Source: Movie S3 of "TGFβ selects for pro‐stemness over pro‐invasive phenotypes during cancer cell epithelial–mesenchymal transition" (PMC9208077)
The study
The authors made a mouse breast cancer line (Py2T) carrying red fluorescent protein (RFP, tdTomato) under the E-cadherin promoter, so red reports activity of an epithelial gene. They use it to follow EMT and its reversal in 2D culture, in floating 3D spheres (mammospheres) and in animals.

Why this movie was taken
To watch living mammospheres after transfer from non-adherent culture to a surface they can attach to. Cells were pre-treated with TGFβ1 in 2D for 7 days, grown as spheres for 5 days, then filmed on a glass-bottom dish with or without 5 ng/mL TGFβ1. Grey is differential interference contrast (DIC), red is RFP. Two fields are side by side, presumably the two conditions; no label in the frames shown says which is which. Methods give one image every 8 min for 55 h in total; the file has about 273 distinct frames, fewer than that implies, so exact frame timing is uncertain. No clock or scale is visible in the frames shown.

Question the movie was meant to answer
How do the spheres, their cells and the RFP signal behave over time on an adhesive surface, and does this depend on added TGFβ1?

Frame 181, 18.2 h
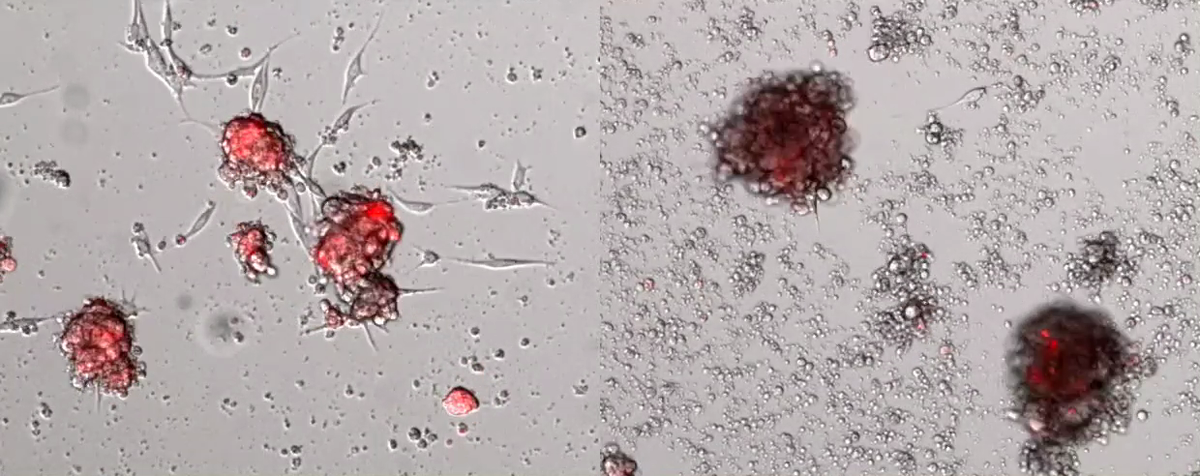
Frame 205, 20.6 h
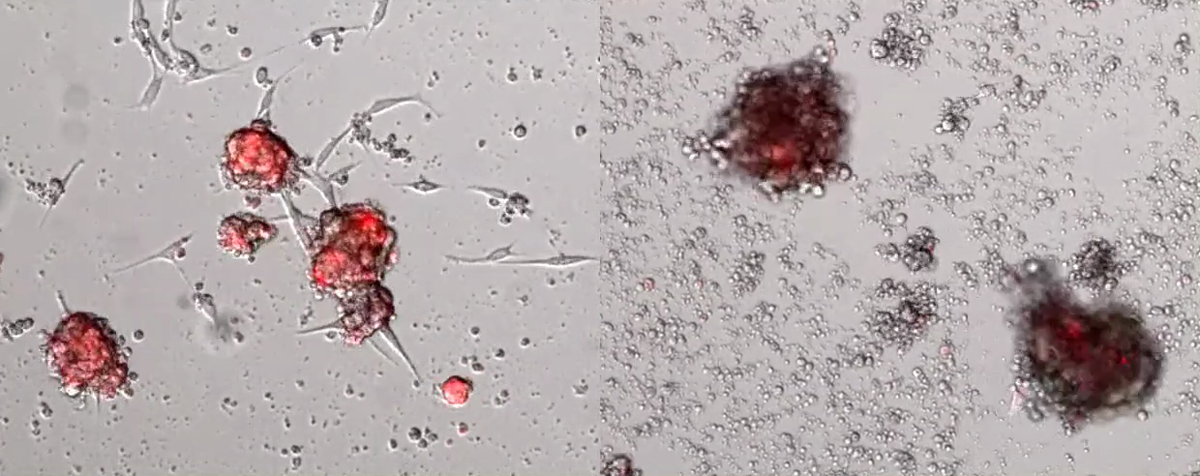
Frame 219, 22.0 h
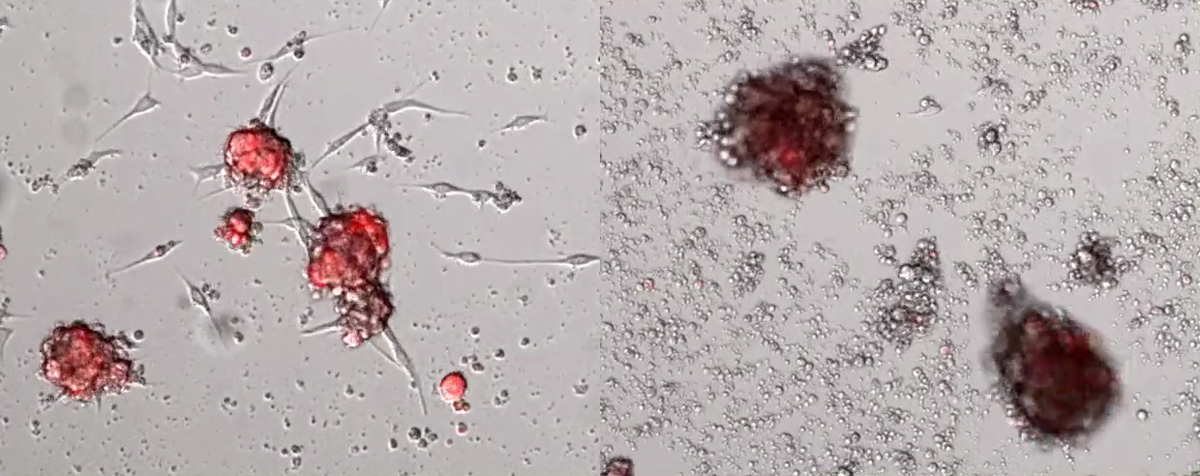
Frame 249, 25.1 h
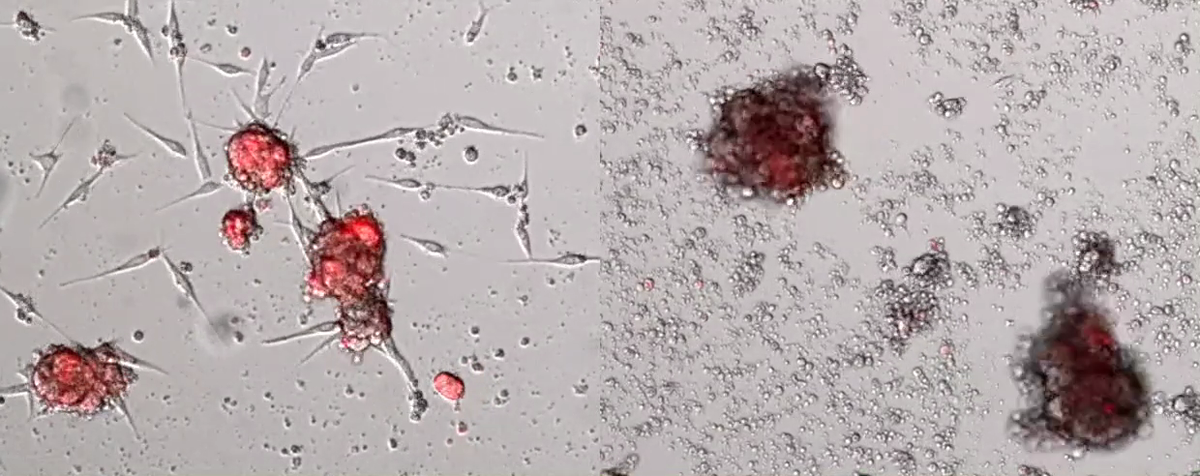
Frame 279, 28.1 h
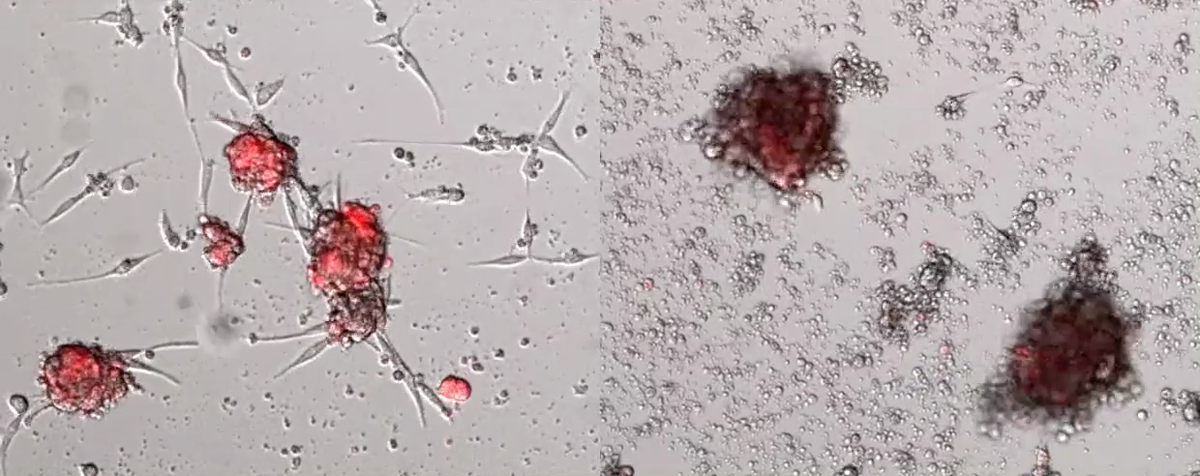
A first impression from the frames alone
Dispersed cells are RFP-low while the cores they surround stay RFP-high. Seen: from about 18 h a growing population of spindles with almost no RFP surrounds cores that stay bright to 55 h. The small RFP-high body remains visibly RFP-positive even when flattened, so thinness alone is a weak explanation. tdTomato is stable (established), so a cell leaving a bright core should stay red for many hours. Pale cells already lie on the glass at 0 h. Inference: an existing RFP-low subpopulation probably leaves first and multiplies outside, rather than bright cells switching off after they leave. That would make the sphere a sorter of epithelial and mesenchymal states.

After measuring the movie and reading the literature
Cells crawl from red spheres already pale
In one film of breast cancer cell spheres settling on glass, the few cells that could be followed as they crawled out of red spheres already lacked visible E-cadherin reporter when they appeared, but the film cannot show whether they had been red earlier inside the sphere.

The test that would decide the interpretation cannot be run: cells inside the spheres cannot be followed, so their reporter history before emergence is unknown.

The observation is real. In 18 of 18 sampled frames, spindle-like objects sit near glass level (median -0.55 to +1.2) while red cores average 48-55. It is present from frame 1, not from 18 h.

Thinness is not the main cause. One red body that spreads and rounds dims only 1.7-fold. One pale spindle that rounds and divides beside it stays at glass level in 6 of 6 frames, while the same measurement on the red body reads 88-105. Each control is n=1, and very weak red would be missed.

I followed 4 exits from 2 spheres. All 4 were pale when they appeared, and beyond 14 px from the red edge cell pixels were close to glass. Against this, cells near the rim of the lower-left sphere read slightly above glass, and wider ROIs fell slightly as cells moved away. I read this as rim signal, but a small loss is not excluded. Summed core red fell 43% from frame 1; spheres leaving the field were not separated from loss of red cells.

So, for the followed cells, pale on emergence is seen. That they are leftovers which never regained the reporter is inferred. The sphere populations were incompletely epithelial before plating (Fig. 4D,E), which fits leftovers but also uniform partial MET. The paper's alternative, renewed EMT under autocrine TGFβ, has inhibitor and pSmad2 support and is about as likely. One clear division outside was seen; its share of growth, and any 'sorting', are untested.

The paper already reports and plots RFP-low migratory cells around red spheres (abstract, section 3.6, Fig. 6B,C, Fig. S8). By eye Fig. 6C includes about five brighter migratory cells, so a minority may leave red or fade later. The nearest other papers opened show residual mesenchymal subpopulations with a similar reporter and E-cadherin-poor cells around E-cadherin-rich cores.

I withdraw one earlier point: the RFP-low sphere extends pale spindles from frame 7, but none of at least two larger ones clearly detached by frame 181.

What is left is modest: four exits, pale at first sight. Photoconverting or sorting red and pale sphere cells before plating would decide their origin.

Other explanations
1. Red cells re-undergo EMT inside, then leave (paper's model). For: receptor inhibitor stops migration, pSmad2 in migrating cells. Against: nothing in this movie; not visible. About 40%.
2. Bright cells fade after leaving. Against: 0 of 4 followed exits start bright, and RFP protein falls over days of TGFβ (immunoblot). For: Fig. 6C has by eye about 1 bright and 4 intermediate among about 60 migratory cells; ROI values drop slightly on exit. About 10% as the main route, possible for a minority.
3. Thinness or display floor. Flattening costs 1.7-fold (n=1); one pale cell is glass-level even when round. About 5% as main cause; weak RFP like that of the dark sphere (mean 12-16) could be lost on spreading.
4. Bleaching. The n=1 body loses about 20-35% in 55 h and stays red. Rejected as main cause.
5. Reporter-silent cells. Untreated 2D controls include a low-RFP group. Not excluded, about 10%.

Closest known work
Nearest: PMC9208077 (source, opened): same cells and observation, quantified. Left as new: only that 4 of 4 followed exits are pale on emergence, which the paper does not state in the passages read, and the untested alternative that they are leftovers.
PMC4912796 (Z-cad sensor, passages opened): mesenchymal subpopulations found by an E-cadherin-promoter reporter, with unequal reversion after TGFβ. Differs: no exit from adherent spheres in passages read.
PMC3925315 (passages opened): E-cadherin-null cells surround wild-type cores in embryoid bodies. Differs: knockout stem cells, no migration on glass.
PMC5051642 and PMC3492491: abstracts only, not opened.

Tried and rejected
Movie S1 as a clock for reporter loss: red falls 63% in 6 h and cells pale within hours. This goes against a stable signal, but S1 is confocal, and rounding cells look red while flat ones look grey, so focus and bleaching confound it; that explanation is inferred. The immunoblot is the better guide.
Movie S2: mixed red and pale 2D cells, no spheres.
RFP-low sphere as a source of shed cells: withdrawn after checks. Its redness against right-field spheres (8-36) is not comparable: different masks, focus and perhaps display.
Pink fragments beside the large sphere (frames 81-97, 245-287, 435-505) could be debris or a red protrusion; red exit is not strictly excluded.
Automatic measurement of the rounded dividing cell failed; replaced by hand-placed disks with positive and negative controls.
Not done: full lineage, division rate, origin of the spindles present at frame 1.

